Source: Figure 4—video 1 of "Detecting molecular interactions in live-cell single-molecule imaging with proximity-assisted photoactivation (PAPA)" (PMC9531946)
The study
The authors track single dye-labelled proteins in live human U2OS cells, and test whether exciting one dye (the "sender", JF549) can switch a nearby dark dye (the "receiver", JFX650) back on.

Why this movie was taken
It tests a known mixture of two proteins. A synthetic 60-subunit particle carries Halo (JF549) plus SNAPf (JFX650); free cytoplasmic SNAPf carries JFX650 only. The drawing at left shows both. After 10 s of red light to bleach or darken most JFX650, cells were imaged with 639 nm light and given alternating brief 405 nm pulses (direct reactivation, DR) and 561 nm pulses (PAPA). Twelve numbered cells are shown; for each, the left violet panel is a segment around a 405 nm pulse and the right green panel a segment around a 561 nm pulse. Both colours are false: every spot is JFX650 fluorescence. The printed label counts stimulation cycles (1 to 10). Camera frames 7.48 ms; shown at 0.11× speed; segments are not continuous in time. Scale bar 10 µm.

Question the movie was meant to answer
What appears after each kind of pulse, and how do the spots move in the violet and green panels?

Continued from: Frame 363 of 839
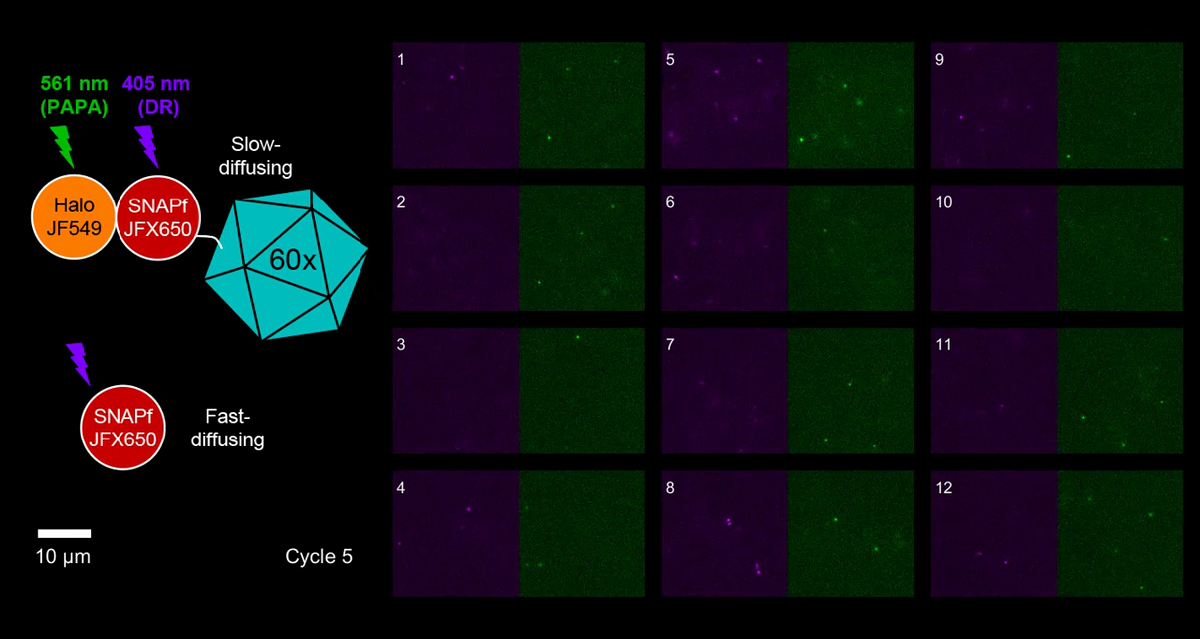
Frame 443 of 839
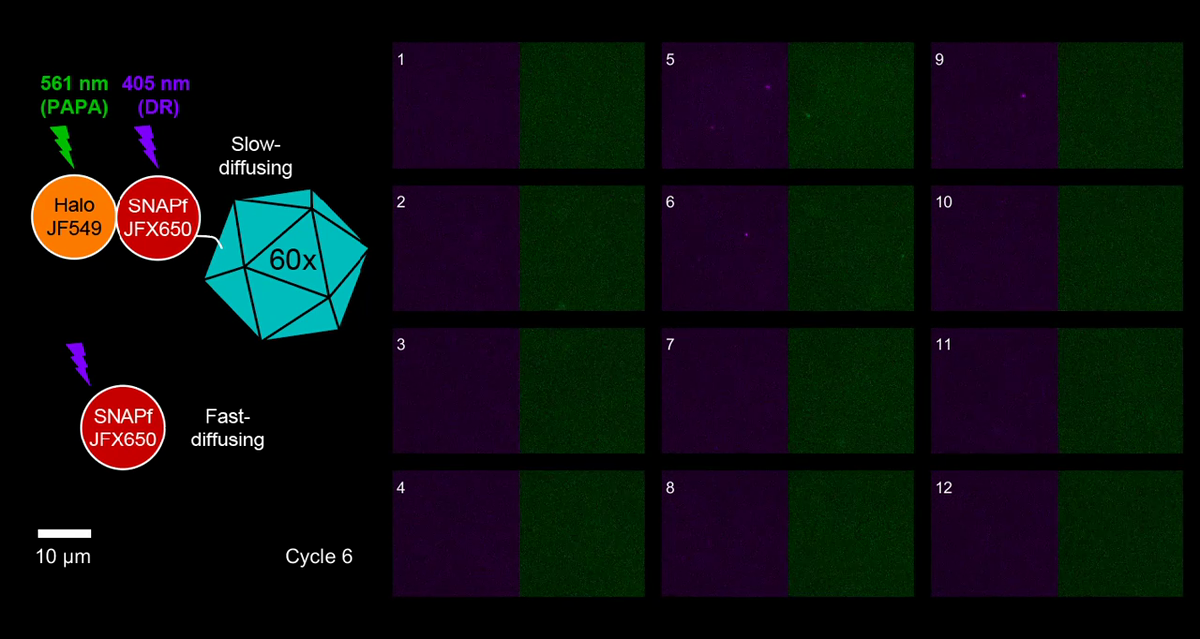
JFX650 revived beside JF549 now gives one of the cleanest PAPA results so far. In the 561 nm segment of cell 7, which began the cycle dark, one emitter stays within about 0.6 µm of its first site for nearly 0.2 s. Two of cell 12's emitters do much the same. All probably ride on bulky particles. The stationary spots in cells 3 and 8 predate the pulse, so they add nothing.

Direct reactivation reaches particles too. In cell 6's 405 nm segment, three sites hold emitters on and off through about 0.15 s, although one of them predates the pulse, and cell 12 keeps near-stationary emitters for about 0.2 s. An emitter remains at cell 8's close-pair site to the end of the segment, supporting the particle reading. Spots in cells 2 and 5 mostly change position, consistent with free SNAPf.

Cell 5's 561 nm emitters fade to almost none before the cycle ends. Cycle 6 opens nearly dark with no visible pulse; slow leftovers remain in the 561 nm segments of cells 2 and 5.

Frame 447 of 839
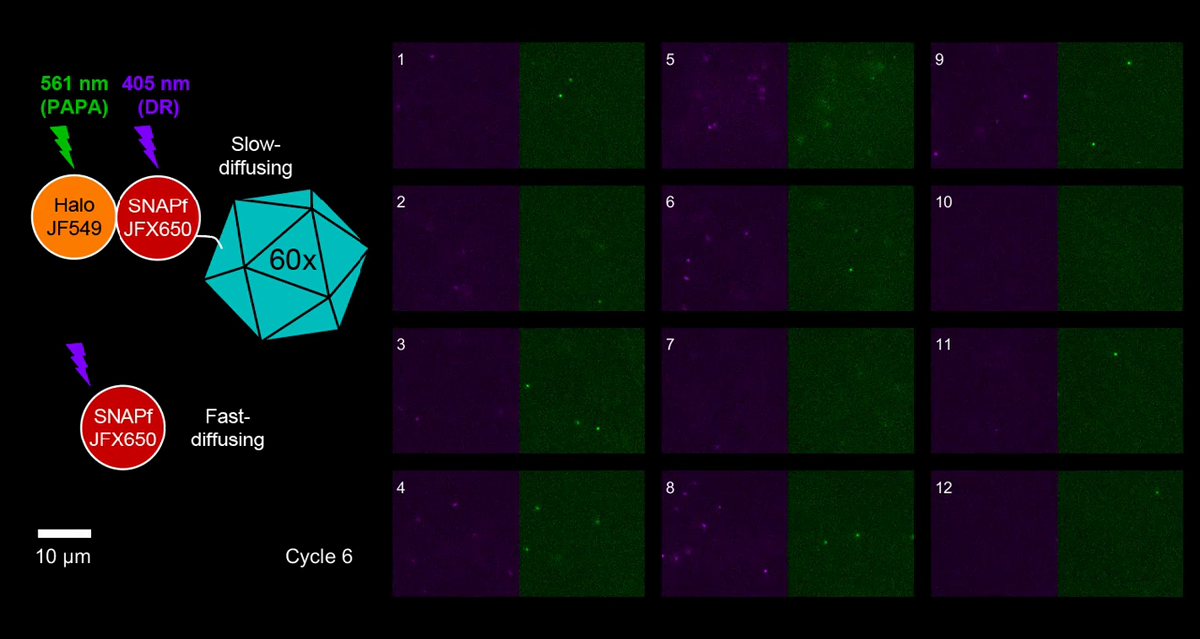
Both pulses revive JFX650 again, so a switchable dark pool survives into cycle 6. After the one-frame sender glow, cell 3's 561 nm segment goes from dark to three discrete emitters, and cells 1, 4, 8 and 9 from dark to two or three each. In cells 1, 3, 4 and 8 these all lie outside the nuclear shadow mapped by the glow, as expected if JF549 revives dye on particles excluded from nuclei, although free SNAPf is also meant to be cytoplasmic. Cell 5 again gains several blurred emitters over haze.

Cell 10 glows widely yet reveals no clear emitter after either pulse. Since 405 nm needs no sender, this suggests that little switchable JFX650 remains there, or chance.

After 405 nm, cells 5 and 8 gain most, with cell 8's emitters already appearing during the pulse. Single spots in cells 6 and 9 predate it and have hardly moved. Mobility of most new emitters cannot yet be judged.

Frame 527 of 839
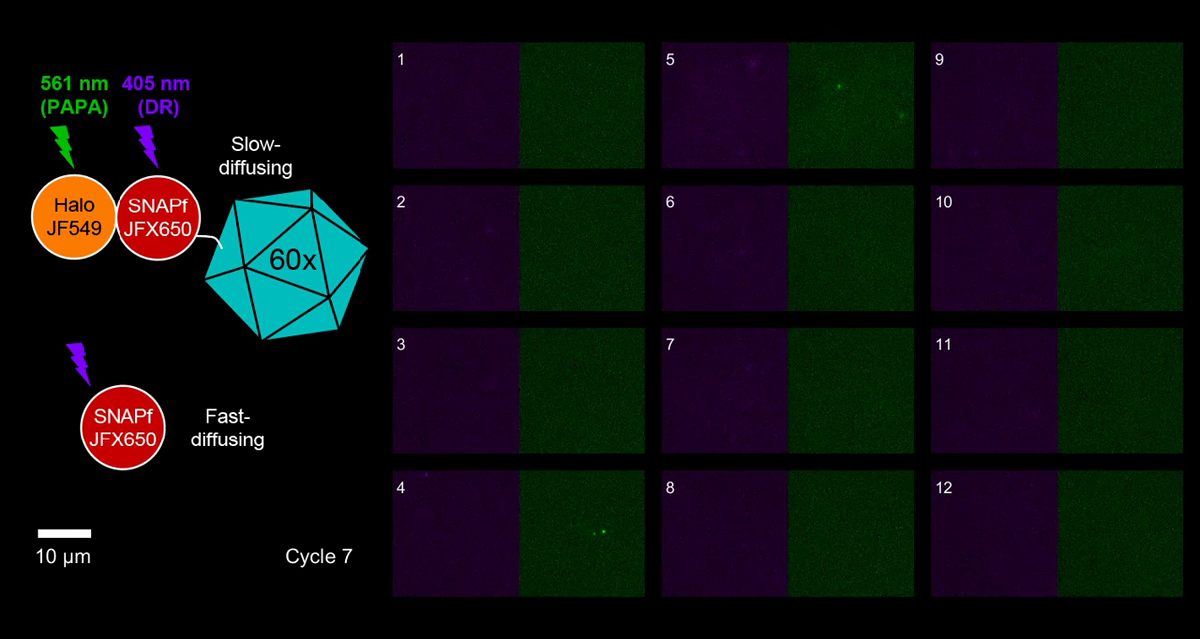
JFX650 on particles shows up again after 561 nm light as cycle 6 decays. Cell 3 began this cycle dark, and one of its revived emitters, near the edge of the imaged area, stays at essentially one site for about 0.2 s, a clean match to dye held beside JF549 on the bulky particle. Cell 12's emitter holds for about 0.16 s. Cell 8's vanish within about 0.05 s, probably by bleaching, re-darkening or leaving focus.

After 405 nm, spots in cells 2, 4 and 8 mostly change position, as free SNAPf should. Emitters recur near fixed sites in cells 1, 6 and 7, so direct reactivation still samples both populations, although one of cell 6's predates the pulse.

An emitter appears late in cell 10's 561 nm segment, as do several in cell 6. These may be delayed recoveries or arrivals into focus; cell 10 is therefore not wholly empty of usable JFX650.

Cycle 7 opens mostly dark with no visible pulse, so the spots in the 561 nm segments of cells 4 and 5 are leftovers or spontaneous recoveries.

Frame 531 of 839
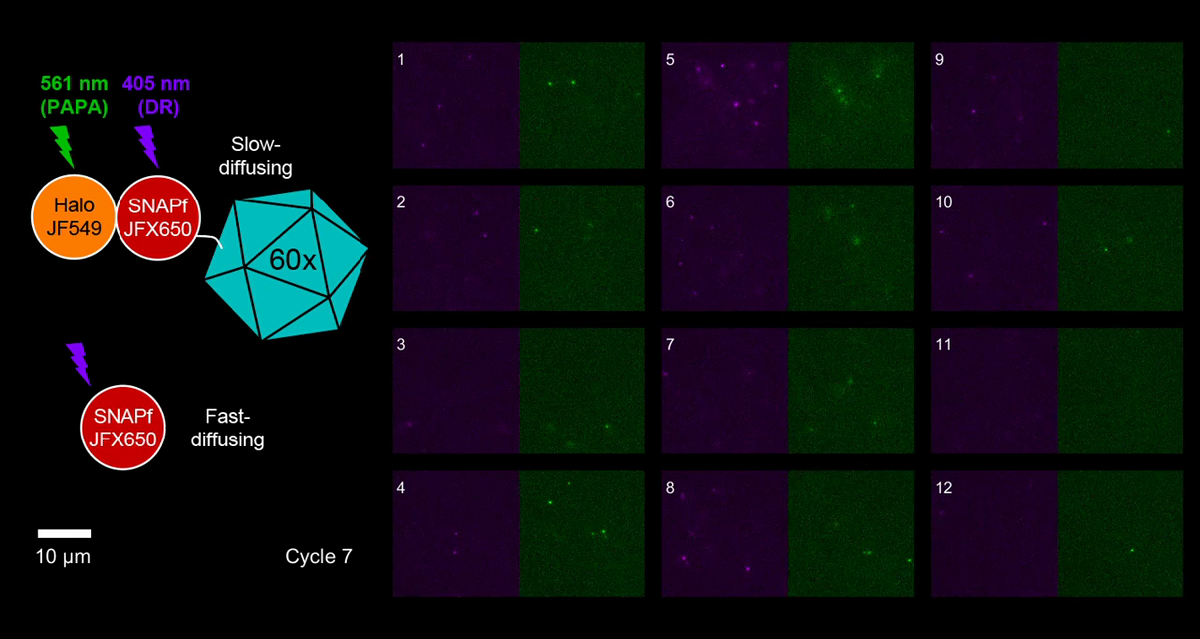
JFX650 is revived by both pulses for a seventh time. Cell 10, silent at the previous pulse, now gains three emitters after 405 nm and two after 561 nm, so that silence was probably chance. After the one-frame sender glow, cell 1 goes from dark to a bright pair and cells 3, 9 and 12 gain one or more emitters each. These clear spots lie outside the nuclear shadows, again fitting cytoplasmic particles. Cell 11 contains sender but yields no clear receiver, and cell 4's close pair predates the pulse and stays in place.

Direct reactivation is strongest in cells 5 and 8, with spots already visible during the pulse. Cell 10's three also appear then; one is essentially unmoved one camera frame later (7.5 ms), while the others shift by up to roughly 1 µm if they are the same molecules, a step expected of free SNAPf but large for a particle. Faint 405 nm emitters in cell 11 fade over that interval, through fast movement, defocus or switching off. Most 561 nm emitters have yet to reveal their mobility.

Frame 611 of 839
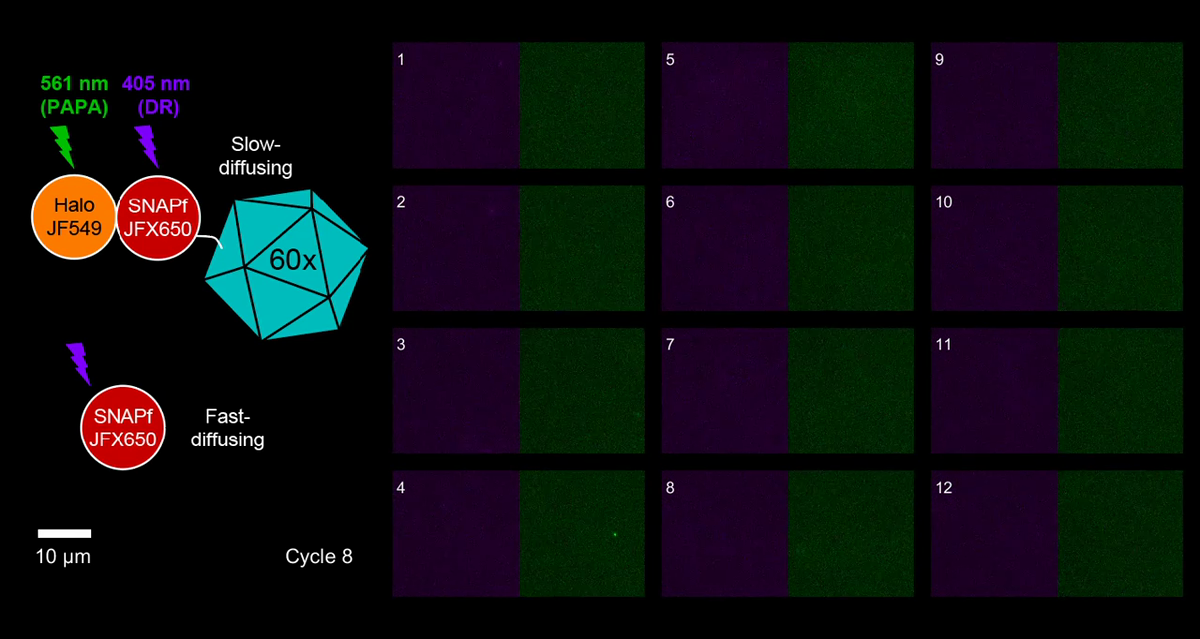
JFX650 gives its cleanest contrast between populations so far as cycle 7 decays. After 561 nm, cell 6 began the cycle dark and keeps one emitter within about 2 µm for the 0.2 s that follow, and a second near one site for about 0.15 s. Cell 7 likewise holds two for about 0.2 s. This confinement is what dye beside JF549 on the bulky particle should show. Cell 4's emitters also persist, one creeping by a micrometre or two, but its close pair predates the pulse.

After 405 nm, cell 9's emitters mostly keep changing position, consistent with free SNAPf. Cell 10's near-stationary emitter, first seen during the pulse, still occupies its site about 0.2 s later, strengthening the case that direct reactivation also reaches particles.

Cycle 8 then opens almost dark, after an unshown interval of bleaching or re-darkening. A spot in cell 9's 561 nm segment vanishes within about 0.05 s, while one in cell 4 stays in place and brightens. With no pulse visible yet, neither can be credited to PAPA in this cycle.

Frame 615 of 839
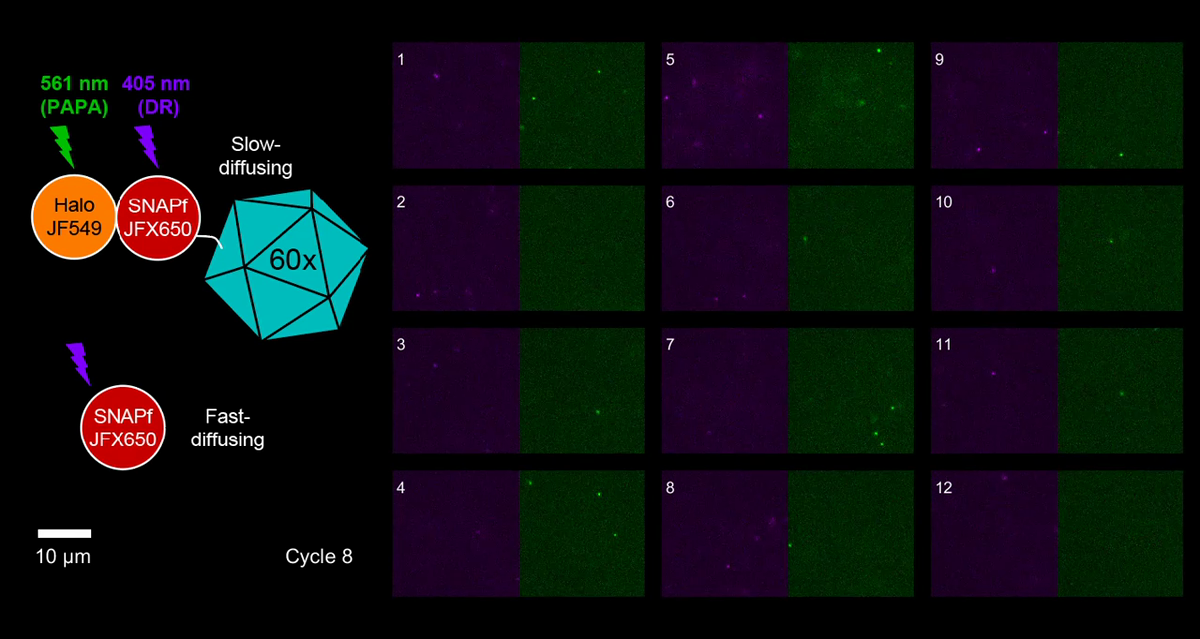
JFX650 is revived for an eighth time, so switchable dark dye still remains. After the one-frame sender glow, cell 7's 561 nm segment goes from dark to at least three emitters, and cells 1, 3, 6, 9, 10 and 11 also start dark and gain one or more. The 561 nm yield is shrinking, however: about sixteen more emitters than baseline across the twelve cells, against nearly forty in cycle 1, probably because bleaching is using up receivers or sender. Most clear spots lie outside the nuclear shadows, though those in cells 3 and 11 sit close to the nuclear edge. Cell 11 revealed no receiver last cycle, so that was probably chance. Cells 2 and 12 glow but show none now. In cell 4, one emitter predates the pulse and stays in place, while two others are new.

Direct reactivation again catches apparent particles. Emitters in cells 1 and 11 and both in cell 9 appear during the 405 nm pulse and have scarcely moved one camera frame later (7.5 ms). Cell 10's shifts by roughly 1 µm, if it is the same molecule. Fast free SNAPf would be harder to match between these frames, so slow emitters may be over-represented among those I can follow.

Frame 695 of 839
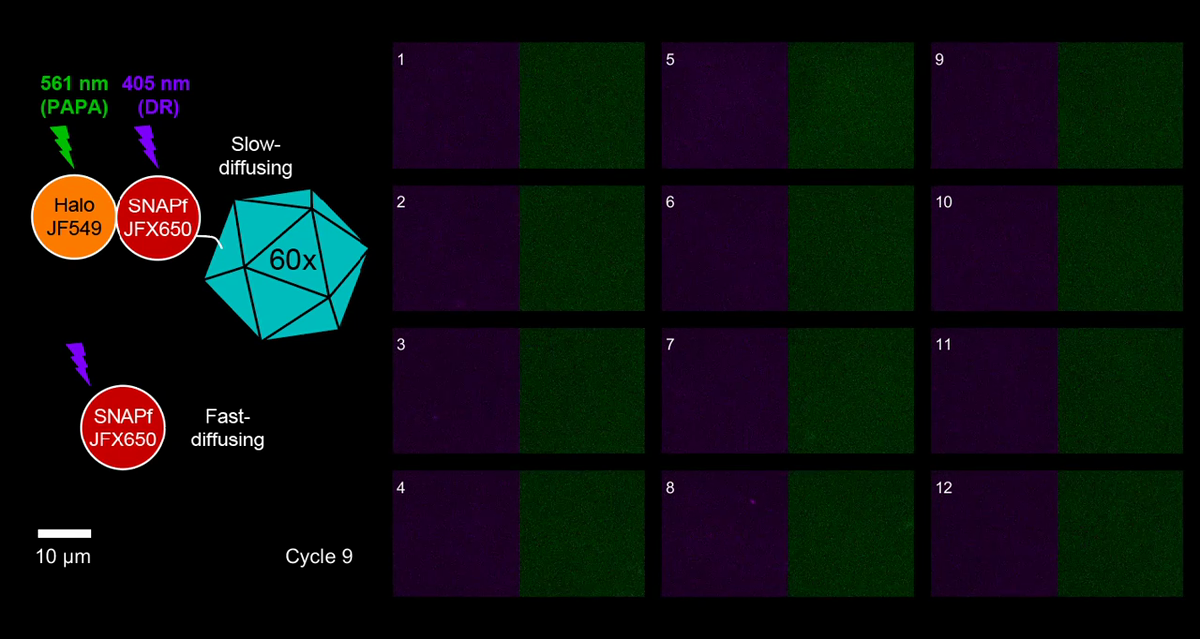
Cell 11 now gives a direct comparison of both mechanisms as cycle 8 decays. Its 561 nm segment began the cycle dark, and one revived emitter stays within about 0.5 µm for roughly 0.2 s, as expected for JFX650 held beside JF549 on the bulky particle. In its 405 nm segment, the emitter that appeared during the pulse holds its site equally long, so direct reactivation very probably caught a particle too.

After 405 nm, cell 6's emitters mostly occupy new positions each time, consistent with free SNAPf. Cell 6 also qualifies the PAPA pattern: its successive 561 nm spots lie several micrometres apart, probably because different molecules are switching or entering focus.

Cycle 9 opens with one of the darkest baselines so far. Single leftovers in the 561 nm segments of cells 1, 4 and 7 vanish within about 0.05 s, probably by bleaching, re-darkening or defocus, but a second, dim emitter flickers near one site in cell 7 before any pulse. One clear emitter appears in cell 8's 405 nm segment with no visible pulse, so spontaneous recovery or entry into focus is likely.

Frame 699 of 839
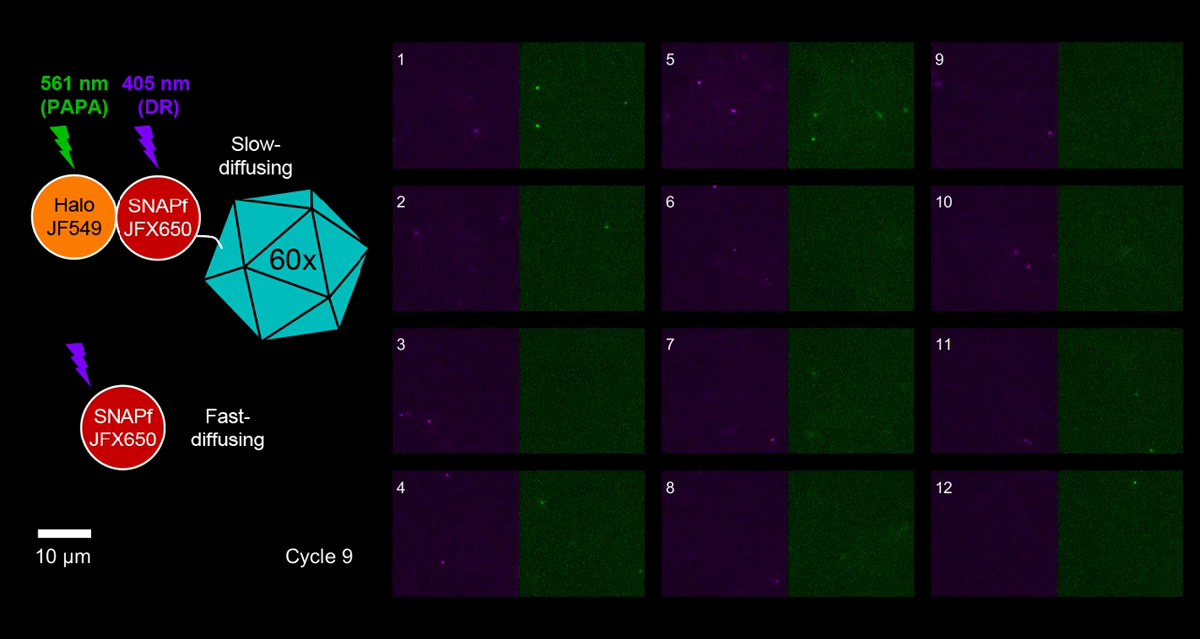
Both pulses revive JFX650 for a ninth time, and the very dark baseline makes the gain unusually clean. After the one-frame sender glow, cell 1's 561 nm segment goes from almost dark to two bright emitters plus a fainter one, and cell 5 gains about five. Cells 2, 7, 11 and 12 gain one or two each, and cell 4's clear emitter is not at an earlier noted leftover. Most lie outside the nuclear shadows, but cell 2's sits near or over one, where cytoplasm above or below the nucleus could hold it. Cells 3 and 8 contain sender but reveal no clear receiver yet.

Direct reactivation again catches apparent particles: emitters in cells 3, 4 and 10 appear during the 405 nm pulse and have hardly moved one camera frame later (7.5 ms), a short test. Cell 10 also gains a second spot afterward, either a fast arrival or a later switch-on. Cell 8's pre-pulse emitter is no longer evident at its site. Longer tracking must show whether the 561 nm emitters are confined.

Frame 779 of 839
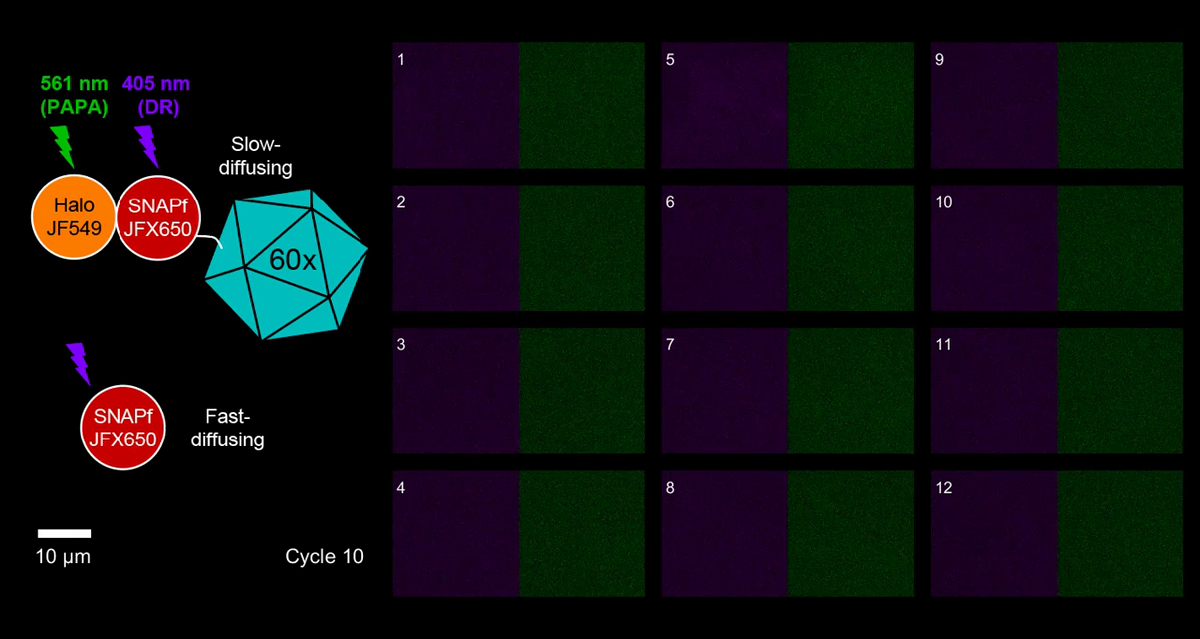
JFX650 on particles again stands out by its confinement as cycle 9 decays. In the 561 nm segment of cell 12, one revived emitter keeps within about 1 µm for roughly 0.2 s, and one of cell 4's does so for nearly as long. Both fit dye held beside JF549 on the bulky particle. The spot recurring near one site in cell 7 was already flickering there before the pulse, so PAPA cannot be credited for it. In cell 1, a spot vanishes and a bright one returns within about 1 µm, so blinking on one particle, or another dye on it, is likely. Cell 8 shows an emitter that first appears late, whereas cell 3 still shows no clear one.

After 405 nm, spots in cell 5 and most in cell 2 change position, as free SNAPf should, but one in cell 3 persists near its site for about 0.15 s: direct reactivation still samples both populations.

Cycle 10 opens darker still. Two leftovers, in the 405 nm segments of cells 7 and 10, vanish within about 0.05 s, leaving no clear emitter in any cell. Any burst that follows will therefore be hard to attribute to leftovers.

